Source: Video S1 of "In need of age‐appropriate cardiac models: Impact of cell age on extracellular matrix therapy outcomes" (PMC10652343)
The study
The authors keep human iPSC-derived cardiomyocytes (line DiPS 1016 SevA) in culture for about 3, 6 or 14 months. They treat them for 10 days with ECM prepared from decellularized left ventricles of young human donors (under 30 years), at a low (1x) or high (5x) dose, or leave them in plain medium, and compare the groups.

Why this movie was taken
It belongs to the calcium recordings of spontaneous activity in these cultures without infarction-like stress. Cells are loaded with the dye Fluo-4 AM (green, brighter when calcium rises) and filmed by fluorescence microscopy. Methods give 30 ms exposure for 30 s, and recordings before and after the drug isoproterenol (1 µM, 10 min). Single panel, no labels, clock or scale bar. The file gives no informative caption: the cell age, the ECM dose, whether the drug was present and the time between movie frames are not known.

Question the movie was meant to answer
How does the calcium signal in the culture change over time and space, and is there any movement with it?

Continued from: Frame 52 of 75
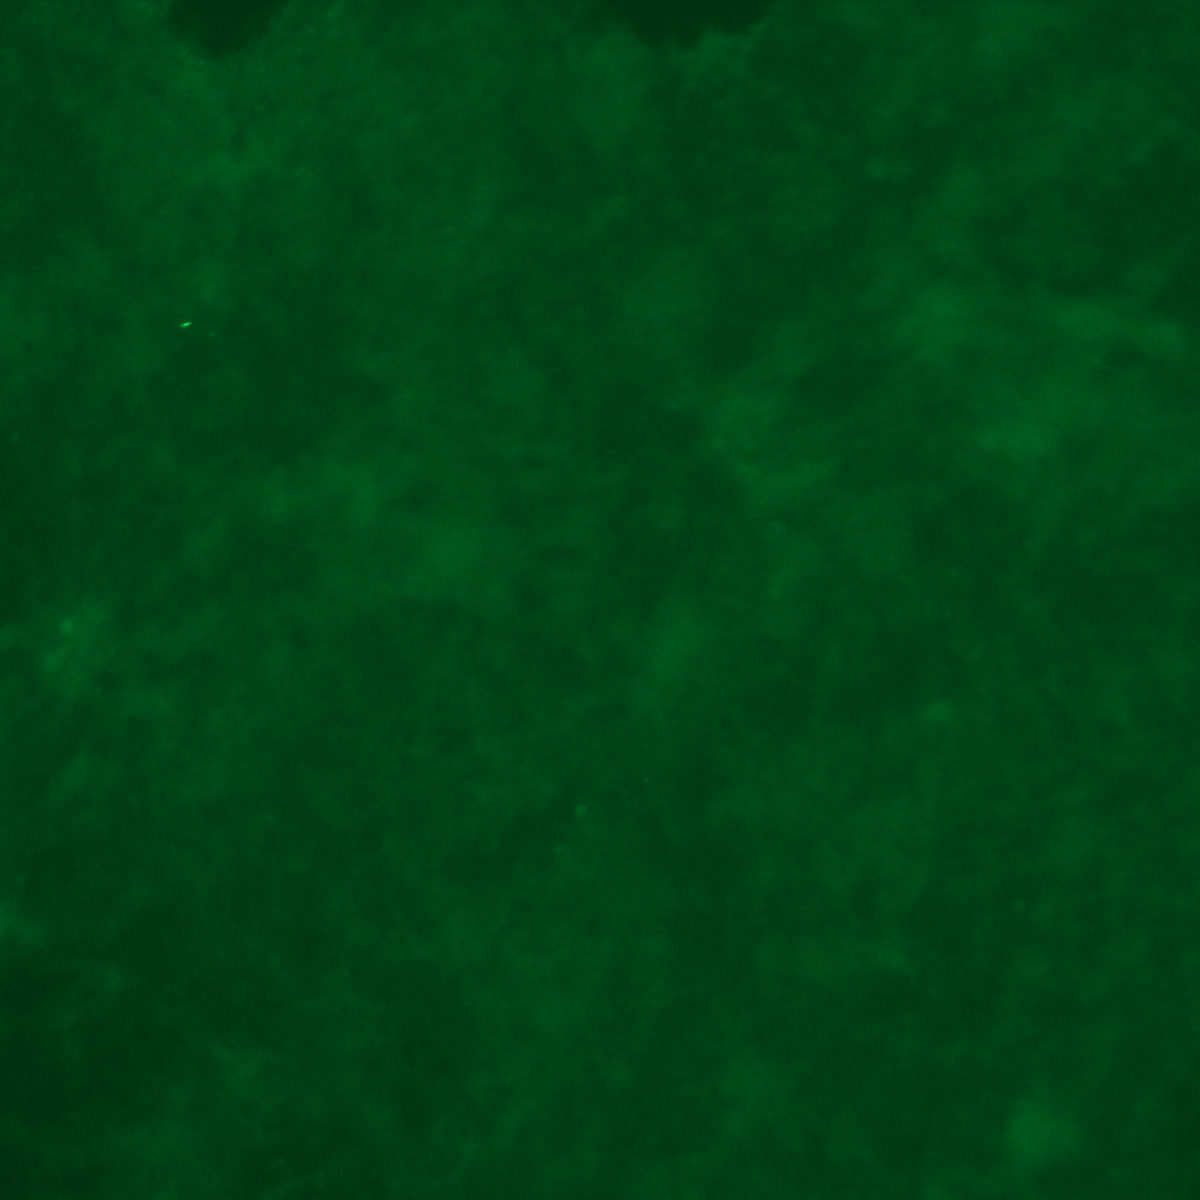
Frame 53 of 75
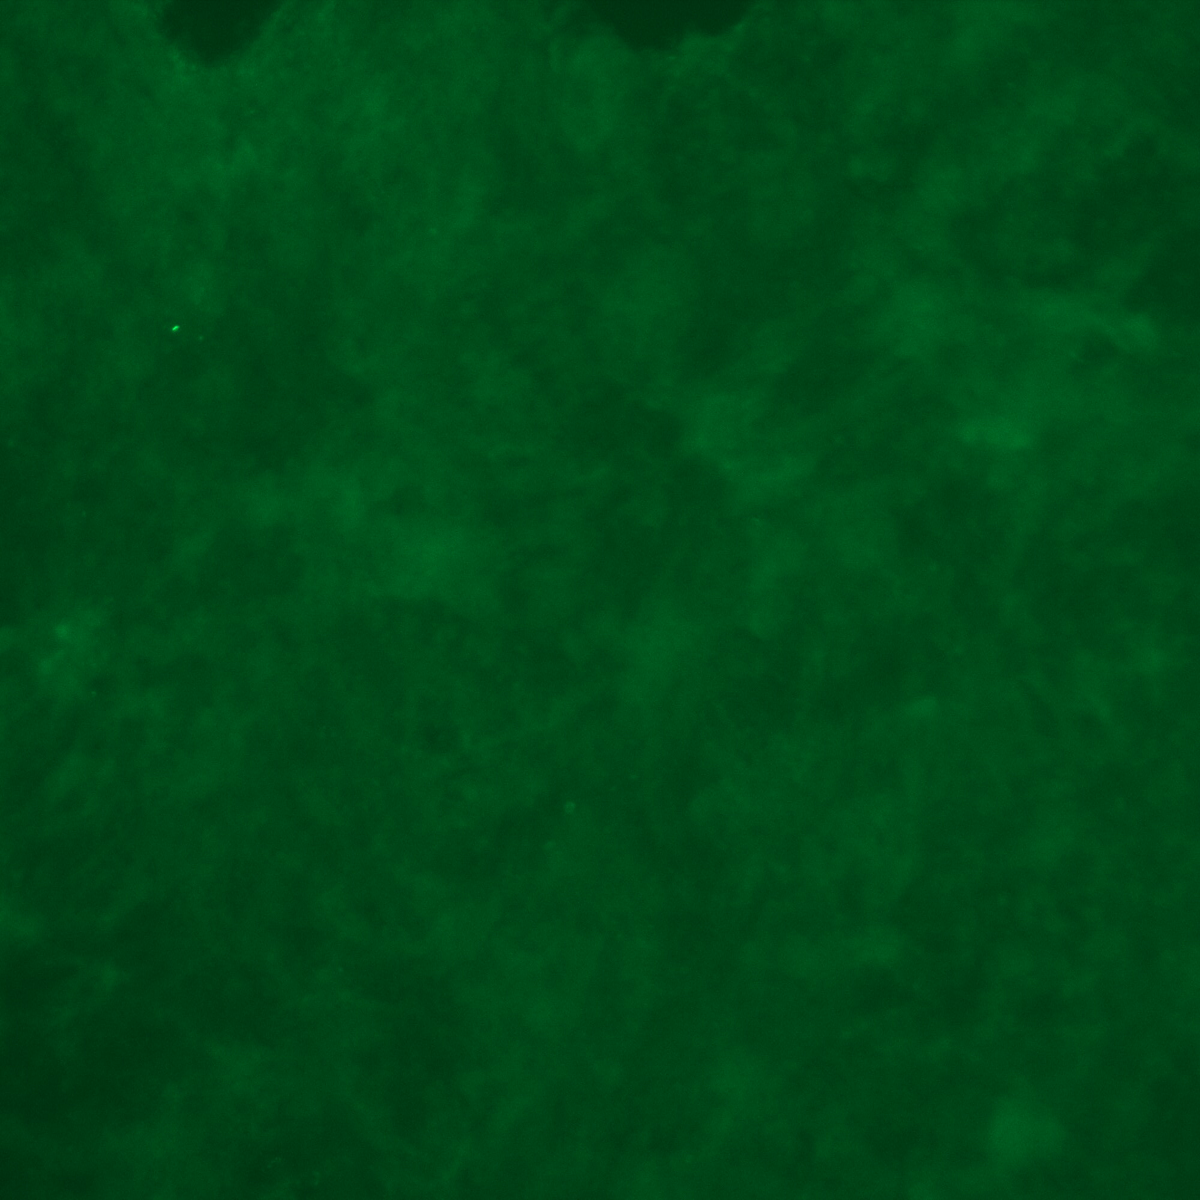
The third beat has moved from its calcium upstroke into strong shortening. The far flank moves toward the near flank by about 1.7% of the field width, mid-sheet by a little over 1% and the near flank by about half a percent, so the cells between draw together by roughly 1.5% in this step. Cells beside the gaps also move inward, while some deeper in the sheet edge the opposite way. This matches the previous beat one frame after its upstroke, so the contraction recurs in size and pattern as well as timing. The repeated gradient probably reflects where cells pull hardest and how firmly the sheet is attached.

Fluo-4 gains the last third or so of its rise, without a front, and stands about 26% above rest, the same relative height as in the beat before. Calcium is therefore probably near its peak while crossbridges are still developing force; tissue thickening could add only a small part. The near-flank speck, streaked one frame ago, is now nearly compact, which suggests that shortening there is already slowing. Peak shortening cannot be placed until the motion stops or reverses.

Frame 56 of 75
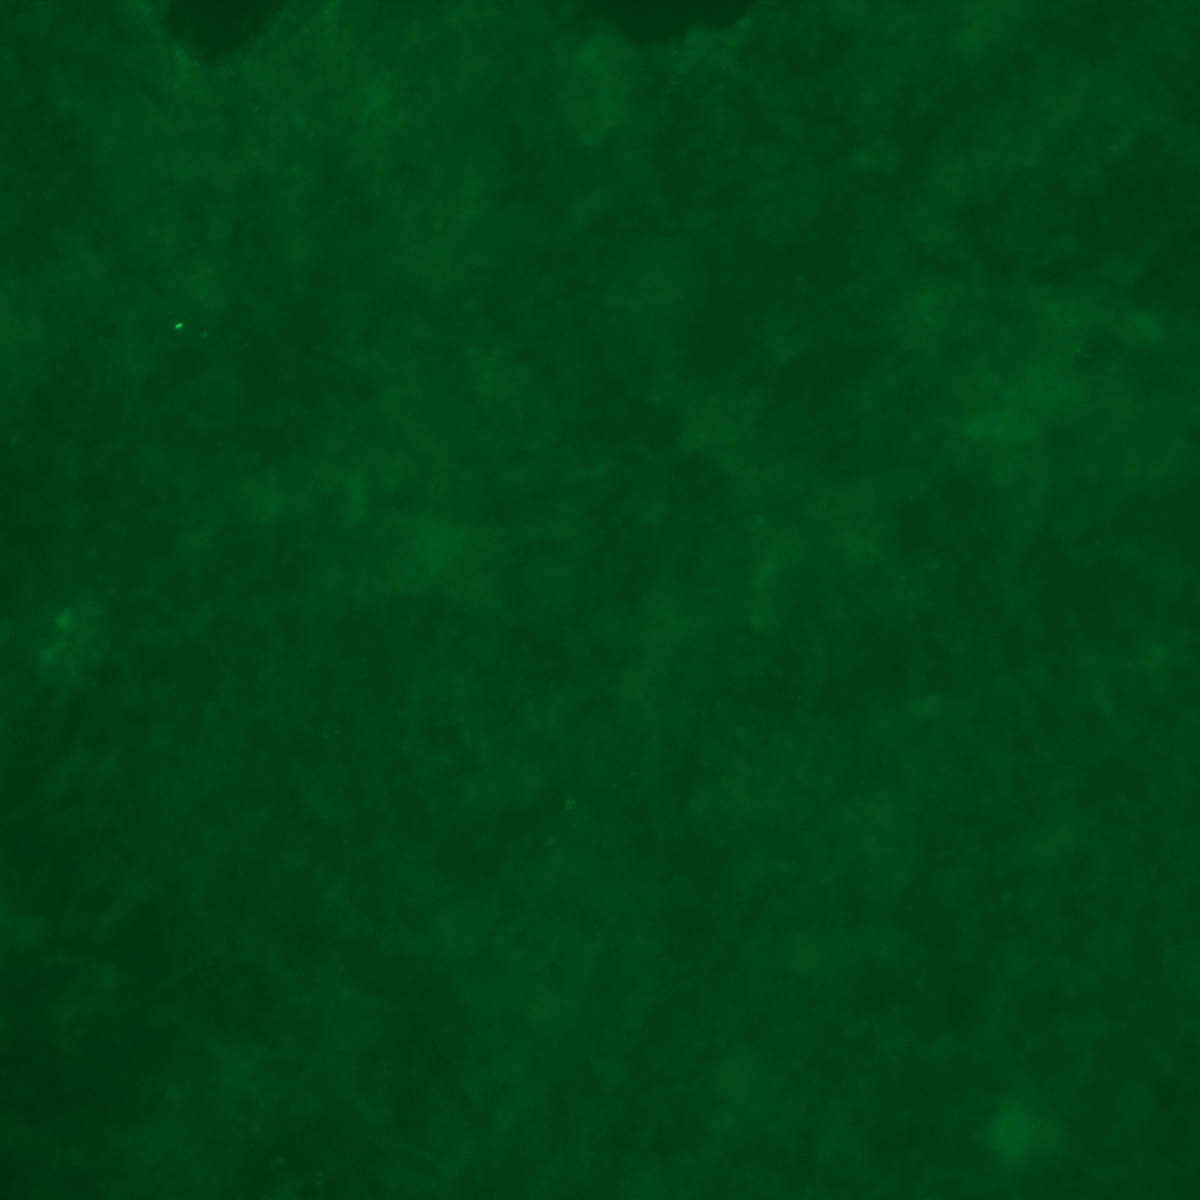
The cardiomyocytes pass through peak shortening and begin to relax, with calcium again leading. Far-flank landmarks move about eight more pixels toward the near flank, hardly shift in the next step, then return by a similar amount; those nearer mid-sheet do the same over about four pixels. Fluo-4 has changed little by peak shortening, fades broadly while the sheet is held short, and falls further as it rebounds, with no front.

The far flank and mid-sheet are now almost back where they were three frames ago, yet Fluo-4 is clearly dimmer. Similar displacement at two calcium levels argues against tissue thickening as the main cause of the signal, although focus may still contribute. It also fits force lagging cytosolic calcium: SERCA and the sodium-calcium exchanger are probably lowering calcium while calcium-bound troponin C and attached crossbridges still sustain shortening.

This turnaround comes 16 frames after the last, so contraction timing follows the calcium rhythm.

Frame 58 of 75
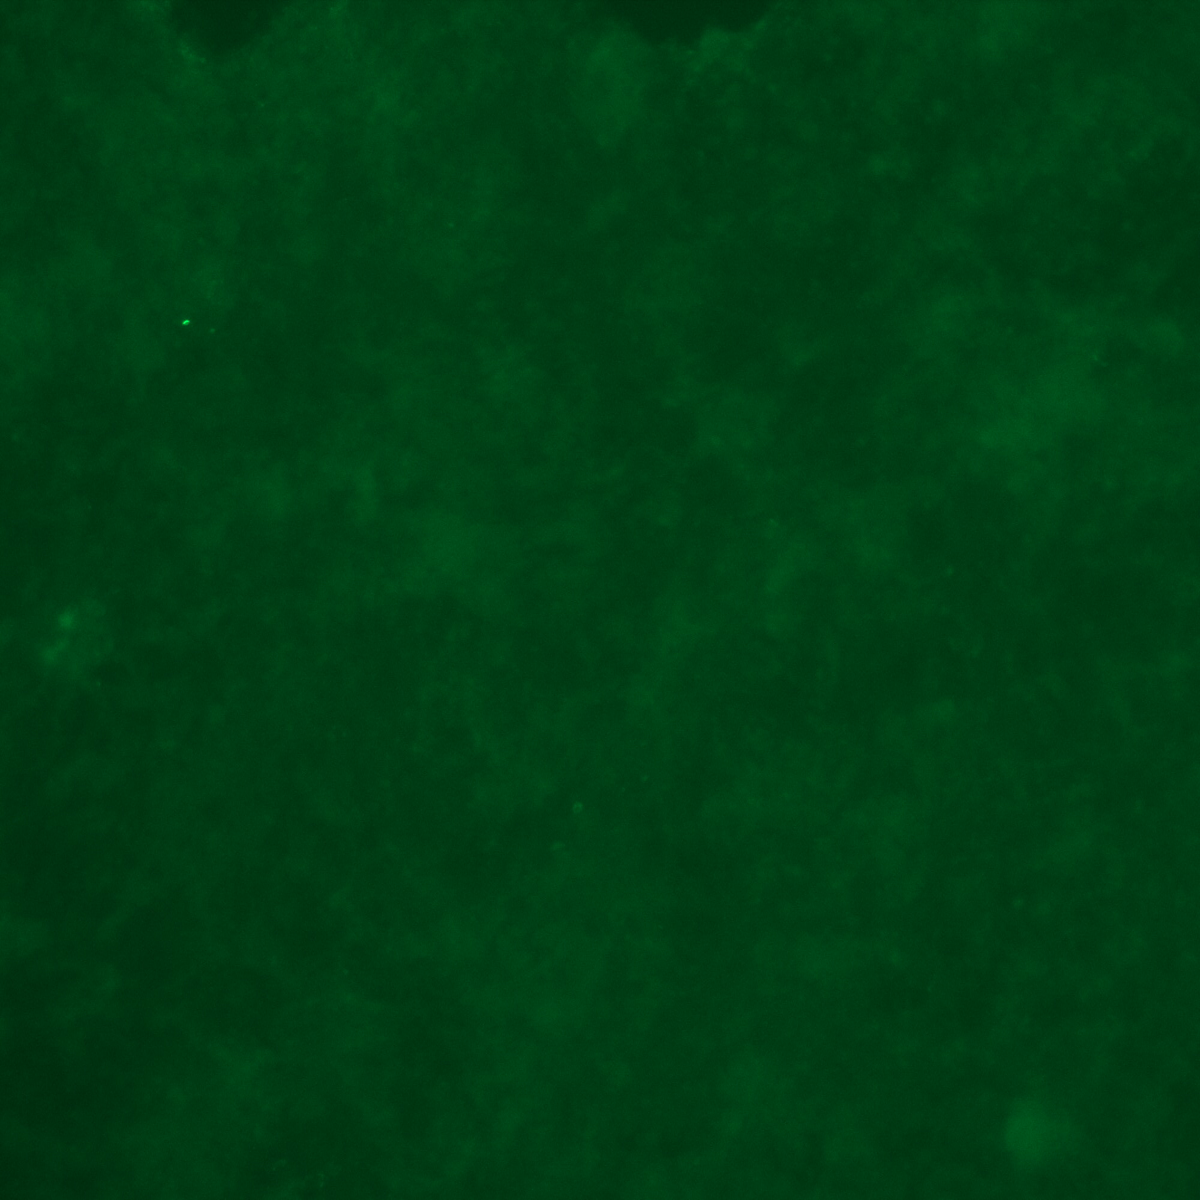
The cardiomyocytes are in the main lengthening phase of the third beat's relaxation. The far flank moves outward by about 1.4% of the field width, mid-sheet by about 1% and the near flank by a third of a percent or so. Most of this comes in the first step and much less in the second. Tissue beside the gaps on the near side retreats slightly toward the margin while deeper cells edge the other way. Crossbridges are probably detaching across the sheet, with elastic recoil slowed by viscous drag.

The far flank covers less distance than in the matching two frames of the previous beat. Dimming also slows sharply in the same second step, so the frames probably fall at a slightly later phase, or that step spans a shorter time; neither implies altered relaxation.

Fluo-4 dims further across the sheet without a front, and its patches fade while travelling with the tissue. The near-flank speck stays bright, which argues against weaker illumination, although thinning may contribute. SERCA and the sodium-calcium exchanger are probably still clearing calcium; neither signal nor length has yet plateaued.

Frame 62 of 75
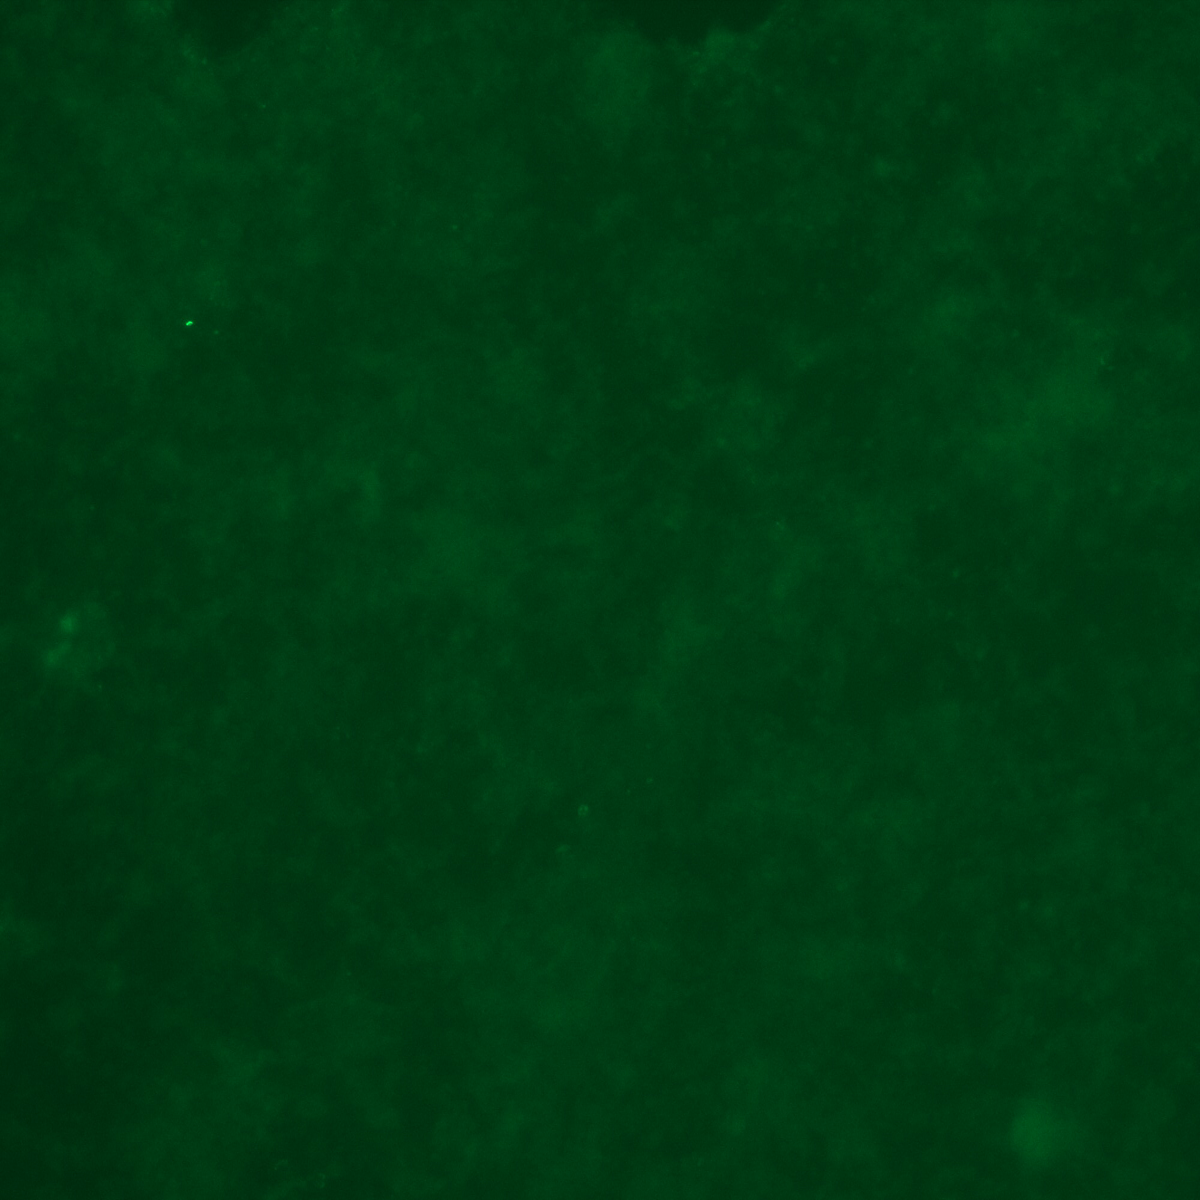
The cardiomyocytes are completing the third beat's relaxation and approaching diastole. Mid-sheet and the far flank move outward by about half a percent of the field width and the near flank by less than half of that. Most of this motion comes in the first two steps, with almost none after that. The sheet between mid-sheet and far flank therefore shifts almost as one piece, as expected if few force-bearing crossbridges remain and elastic recoil is nearly balanced by drag. Fluo-4 keeps fading broadly, without a front, even as motion dies away; the near-flank speck stays bright. SERCA and the sodium-calcium exchanger are probably removing the last of the transient, although bleaching could contribute.

In the last step two small spots go against this decline. The oval cell between mid-sheet and the far flank brightens once more, now from the end opposite to the one where its first event began. A second, smaller and fainter spot brightens deeper in the far flank. Out-of-phase calcium release is therefore not confined to a single cell, and in the oval cell it can start at different sites.

Distance and slowing resemble the same phase 16 frames earlier, so the sheet's relaxation repeats without visible deterioration.

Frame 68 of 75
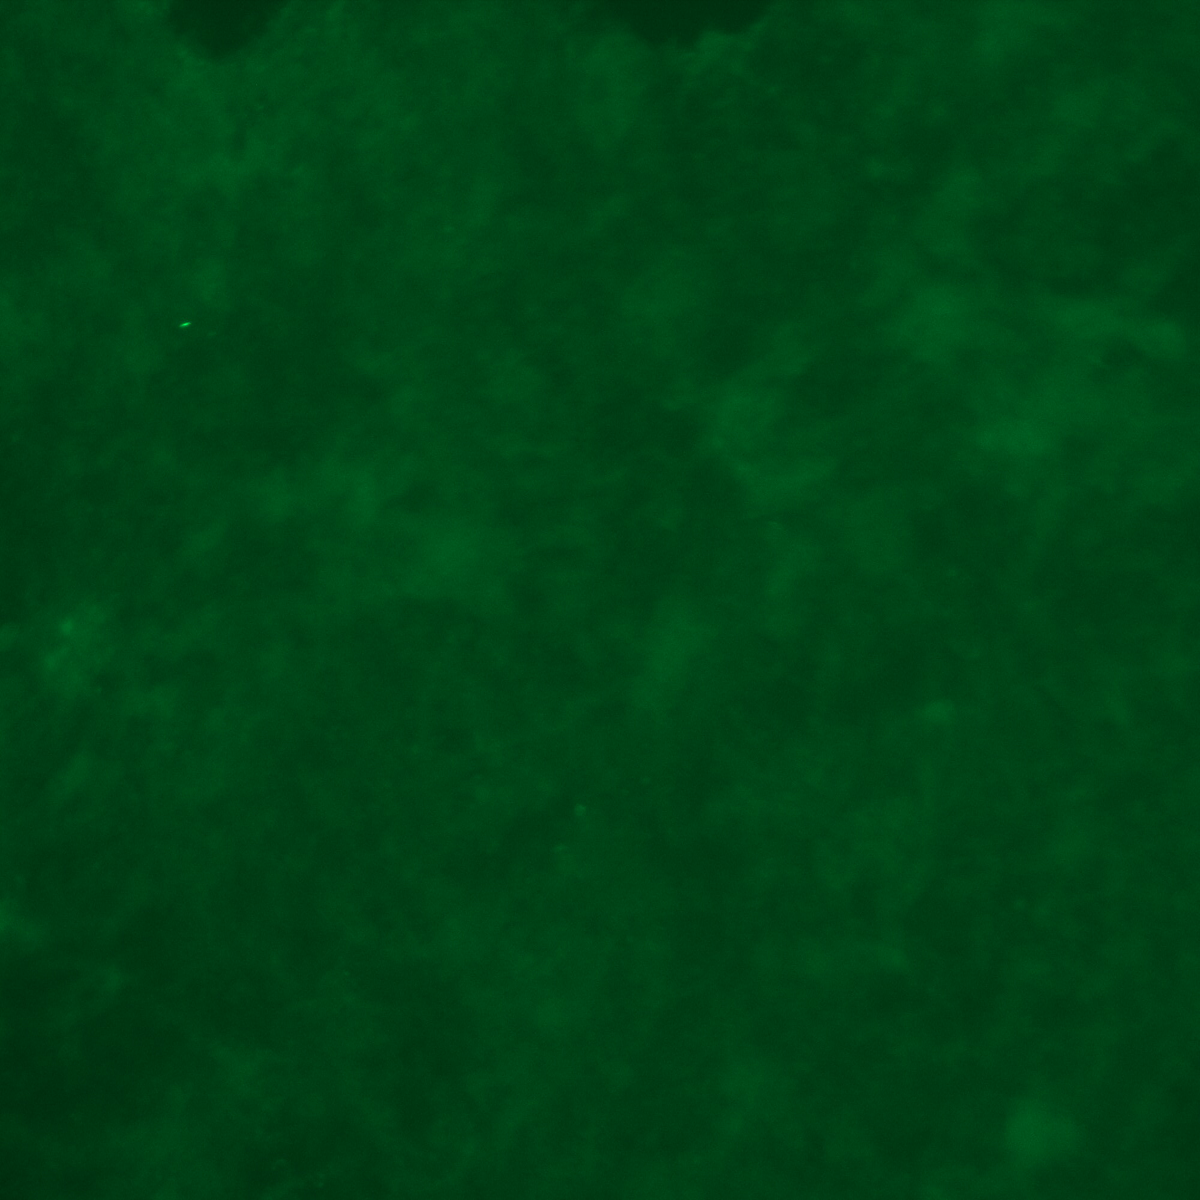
The cardiomyocytes complete their diastolic rest and fire a fourth time. For four frames landmarks do not move and the sheet's Fluo-4 stays low and nearly flat, confirming the plateau. The oval cell peaks early in this rest, its bright zone sliding toward its other end as it fades; the fainter spot deeper in the far flank outlasts it. The sheet then stays quiet for a further frame, so these local releases again trigger nothing nearby.

Fluo-4 then rises in two steps. The first is small, about a fifth of the full gain, yet present everywhere while the tissue is still motionless. Calcium therefore clearly precedes shortening, and thickening cannot explain this onset. It is strongest on the near flank, about twice the gain of the lower far flank, with a band toward the far flank between. The near flank may thus lead by a fraction of a frame, although faster local kinetics or a readout sweep remain possible. The second step brings about half of the rise, the speck streaks and shortening begins.

Patches that gain most at onset are hardly brighter at rest, so uneven dye loading alone does not explain them; release probably differs among cell groups. The onset comes about 16 frames after the last, consistent with a stable pacemaker rhythm.

